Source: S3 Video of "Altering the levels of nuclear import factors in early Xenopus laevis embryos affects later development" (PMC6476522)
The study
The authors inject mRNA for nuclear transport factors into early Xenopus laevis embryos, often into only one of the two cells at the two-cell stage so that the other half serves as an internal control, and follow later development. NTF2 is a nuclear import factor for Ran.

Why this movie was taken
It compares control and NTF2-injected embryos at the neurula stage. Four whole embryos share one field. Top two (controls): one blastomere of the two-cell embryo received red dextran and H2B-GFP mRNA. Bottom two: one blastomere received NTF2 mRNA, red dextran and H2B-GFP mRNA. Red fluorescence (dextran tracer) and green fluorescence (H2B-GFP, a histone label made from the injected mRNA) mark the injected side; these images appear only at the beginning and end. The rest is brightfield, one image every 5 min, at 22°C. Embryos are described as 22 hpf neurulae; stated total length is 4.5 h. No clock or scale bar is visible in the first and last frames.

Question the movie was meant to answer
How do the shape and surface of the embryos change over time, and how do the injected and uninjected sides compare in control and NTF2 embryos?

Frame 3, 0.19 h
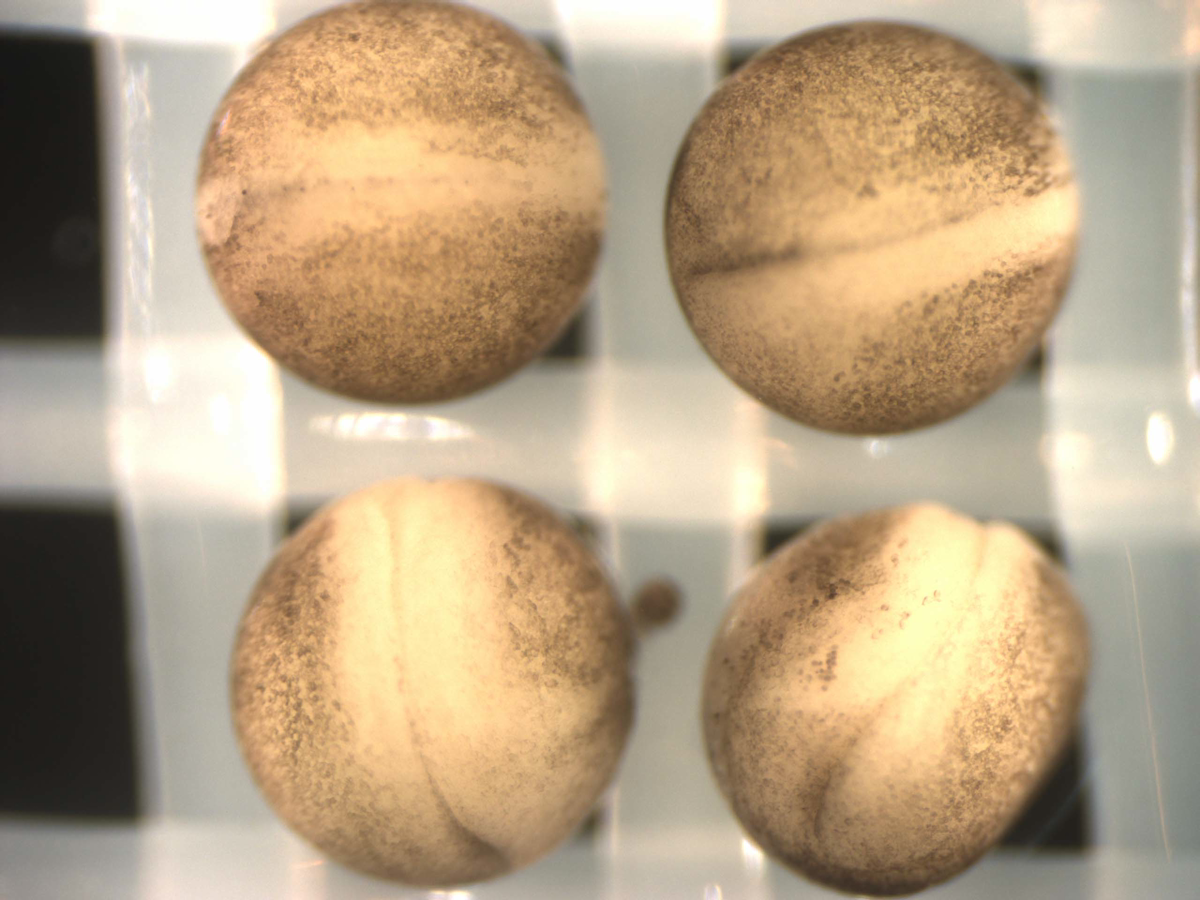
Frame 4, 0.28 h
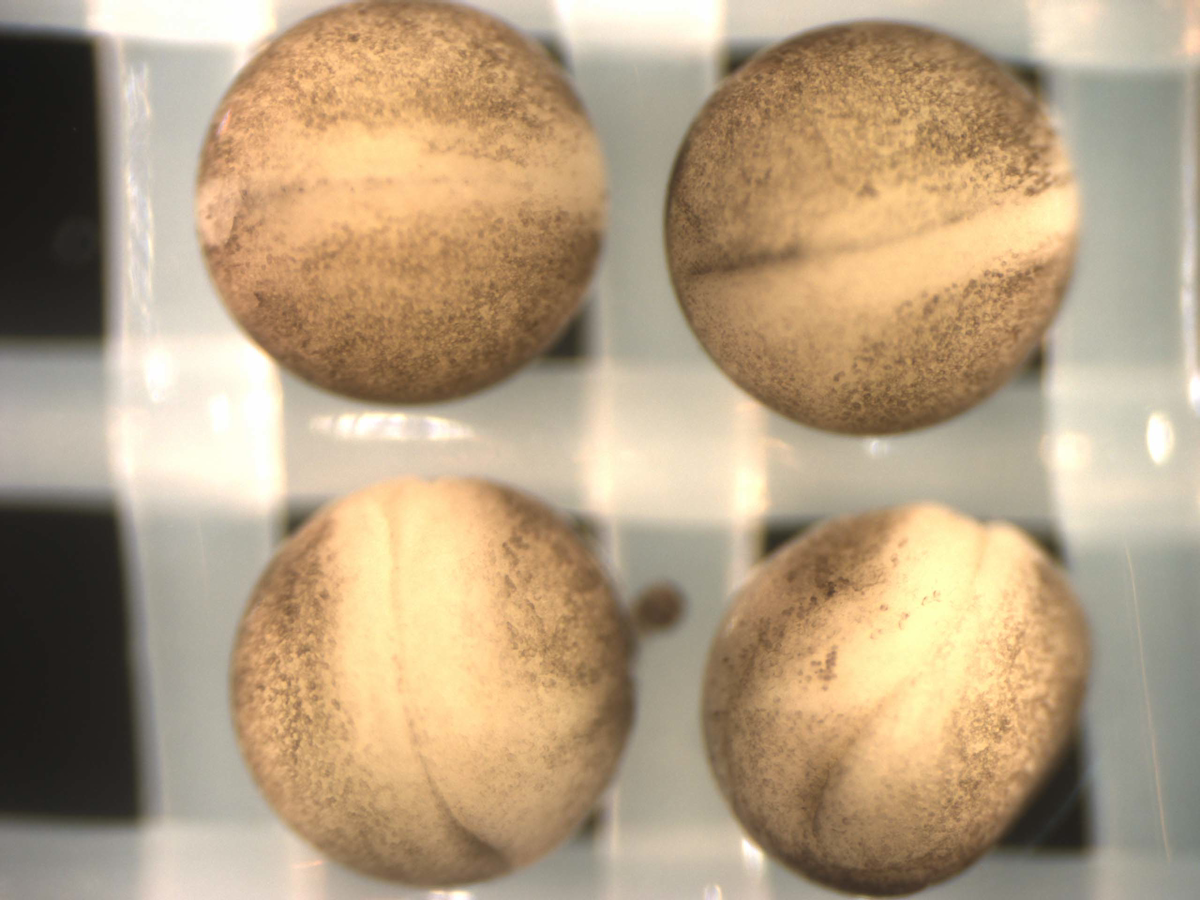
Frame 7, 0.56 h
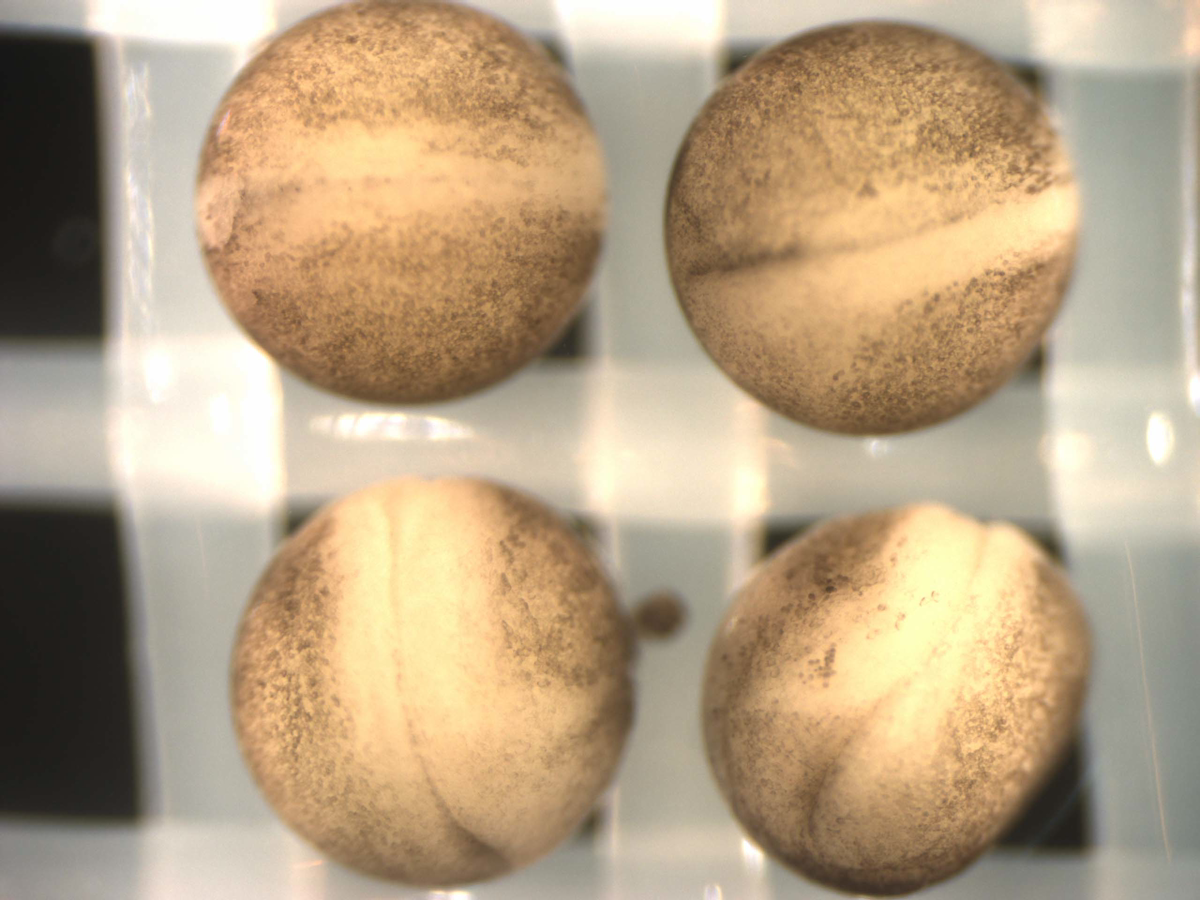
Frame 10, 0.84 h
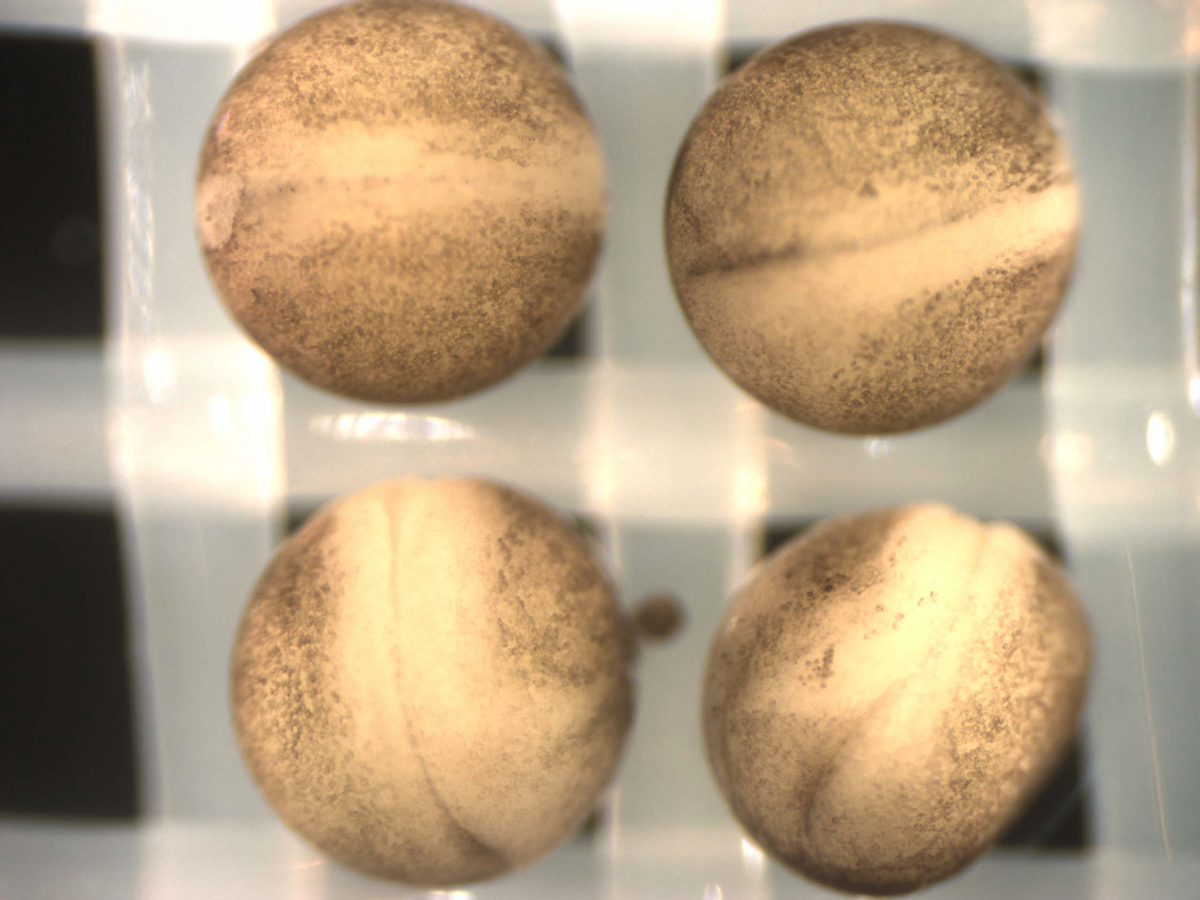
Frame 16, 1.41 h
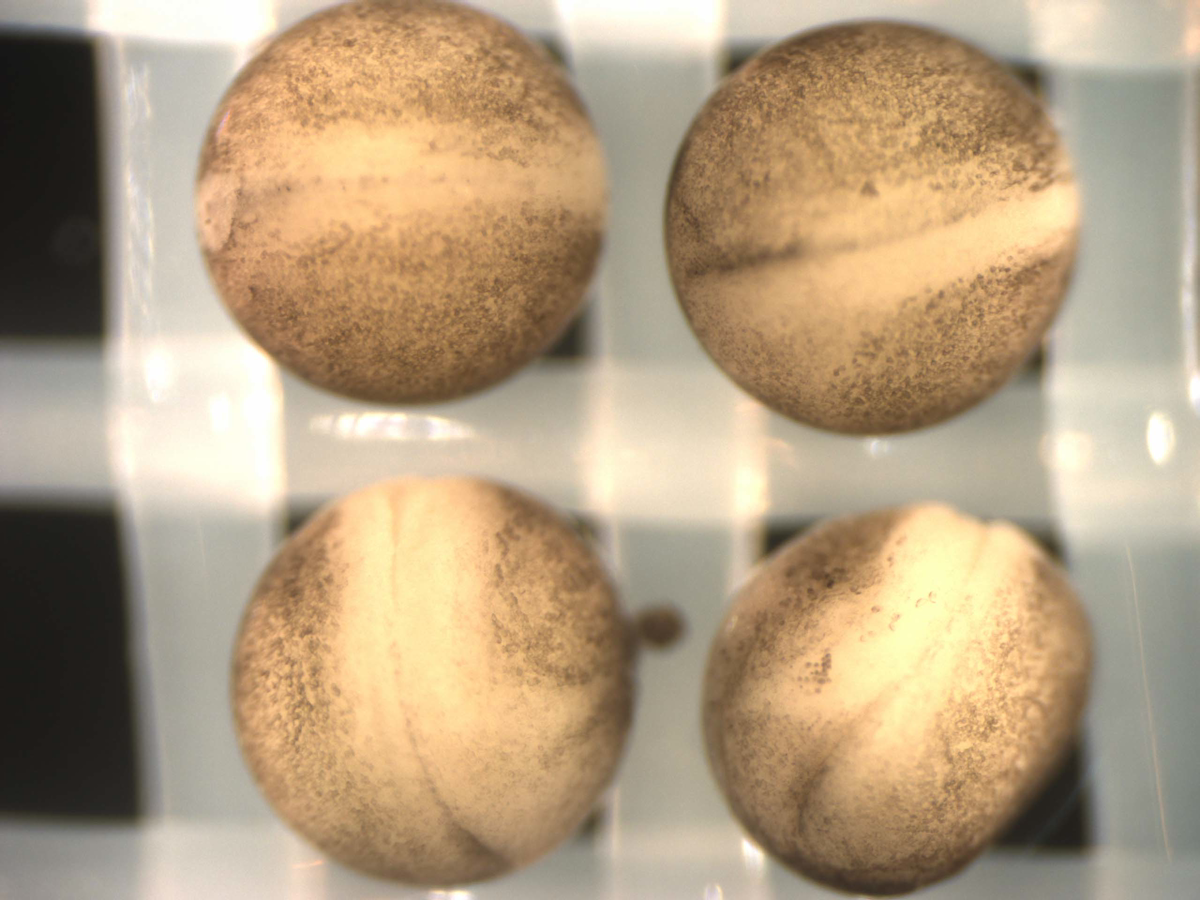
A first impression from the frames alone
A wider pale dorsal territory on the NTF2 side narrows faster, as if morphogenesis were delayed and catching up. Frames: at the start of brightfield this embryo has a broader pale dorsal territory, wider on the injected side, and an open-looking groove. Earlier tracking notes put narrowing over the movie at about 29% in the injected half and 17% in the uninjected half, against 5-8% across controls. Inference: a neural plate delayed before filming would look wide at the start and still be converging strongly while controls are nearly finished. A lasting loss of convergence would predict the opposite. Foreshortening, slight midline shift, or a different batch age could contribute.

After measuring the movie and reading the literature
One NTF2 embryo narrows fast on both sides
In one of two frog embryos given extra NTF2 in one half, the pale strip along the back narrows several times more than in two controls, but flank tissue closes in about equally on treated and untreated sides, which fits a whole embryo at an earlier stage better than a treated half catching up.

What cannot be tested comes first: the movie starts late, stage is not scored independently, no marker shows whether the pale strip is neural plate, and there are only two NTF2 embryos and two controls. Any delay is inferred.

The first reader saw a wide pale strip on the back of the lower-left NTF2 embryo, wider and faster-narrowing on the injected side. Width and fast narrowing are real, in 1 of 2 NTF2 embryos and 0 of 2 controls. Flank-to-flank separation, which needs no lineage boundary, fell to 76% of its start, against 90% in the other NTF2 embryo and 92-94% in controls.

The one-sidedness is not secure. The strip's brightness edge narrows 27% on the injected side and 12% on the other. But tracked tissue beside it closes in by 24.0 and 23.0%, a difference of -0.9 points (95% interval -4.6 to 3.9), with tracking error under 1 px. The sign of the difference changes with distance and position along the axis. The embryo rolled by about 9 degrees, which exaggerates the injected border's motion in raw frames, though a flat calculation also gives equal halves.

Some results speak against this reading. The second NTF2 embryo does converge more on its injected side, by 5.7 points, and both controls lean the other way, by 2.7 and 4.1 points. So a small injected-side lead remains possible. A 5 px boundary error would move the difference by about 12 points, more than any of these values, and the second embryo is misshapen.

The simplest account of the first embryo is that it was at an earlier stage as a whole. Its rate falls from 8.5 to 5.9% per hour as the last open part of its groove closes. In S1 Video one GFP control and one NTF2 embryo with open plates both narrow by about a quarter in an hour and then slow, so fast narrowing does not need NTF2. Surface ectoderm is known to be drawn medially by the closing plate (PMC9340557).

Whether NTF2 caused the lag is untested. The paper's Fig 1 shows larger blastopores after one-sided NTF2, with closure called symmetric, which would fit; it also reports delayed closure on the NTF2 side. Clutch or individual variation could do the same. The nearest outside paper shows a lasting one-sided lag in plate narrowing from another cause (PMC9868421).

In this embryo a lasting loss of convergence is contradicted, a whole-embryo lag is favoured, and a side-specific catch-up is not shown.

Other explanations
1. Injected half specifically delayed and catching up: about 20%. FOR: brightness edge in N1; tracked tissue in N2, diff -5.7; both NTF2 differences (-0.9, -5.7) lie below both control differences (+2.7, +4.1); paper reports delayed closure on the NTF2 side. AGAINST: N1, the embryo of the claim, shows no tracked difference (interval -4.6 to 3.9); sign changes along the axis and with distance; starting excess within the control range; N2 is misshapen, so its sphere fit is poor; possible boundary error exceeds all these differences. With 2 against 2 embryos this is a lead only.
2. Batch, clutch or individual variation with no NTF2 effect: about 12%. The clutch is not stated for this movie. Cannot be excluded.
3. Roll, foreshortening or midline shift only: about 5%. Rotation is real and exaggerates the injected border's motion in raw frames, but boundary-free separation on the sphere still falls 24%, and a flat calculation gives -23.3 and -23.1.
4. Lasting loss of convergence on the NTF2 side: about 3%. Contradicted in N1 (-24%) and N2 (-12%).

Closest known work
PMC6476522 (source, opened): same embryos; delayed gastrulation and delayed closure on the NTF2 side. Left as new: rates for the two halves, near-equal in N1.
PMC9868421 (nearest outside paper, passages opened): one-sided Wee2 knockdown in somitic mesoderm gives a wider plate and slower folds on that side over time. Same geometry and readout; different cause, a lasting one-sided deficit, no both-sided narrowing.
PMC9340557 (passages opened): neural tube closure in two phases; surface ectoderm moves passively and speeds up late. Explains stage-dependent flank motion; no NTF2.
PMC5554259 (opening only, not opened): nuclear size contributes to midblastula timing; no neurulation result seen.

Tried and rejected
Horizontal kymographs alone mix roll, vertical motion and convergence, so were replaced by tracks on a sphere. First optical-flow run gave no output and was rerun. The red channel is saturated and was not used for the boundary. The brightness edge was noisy (C1 injected +16%), so tracked tissue was preferred; its result, which favours the reader, is still reported. Spliced or repeated frames: none obvious; one brightness dip at frame 35. There are 45 brightfield frames, 3.7 h at 5 min, shorter than the stated 4.5 h; rates use 5 min. S1 panels jump in places, so their tracks are rough. Four searches on neurulation and one on NTF2 returned no NTF2 catch-up report in titles and openings.

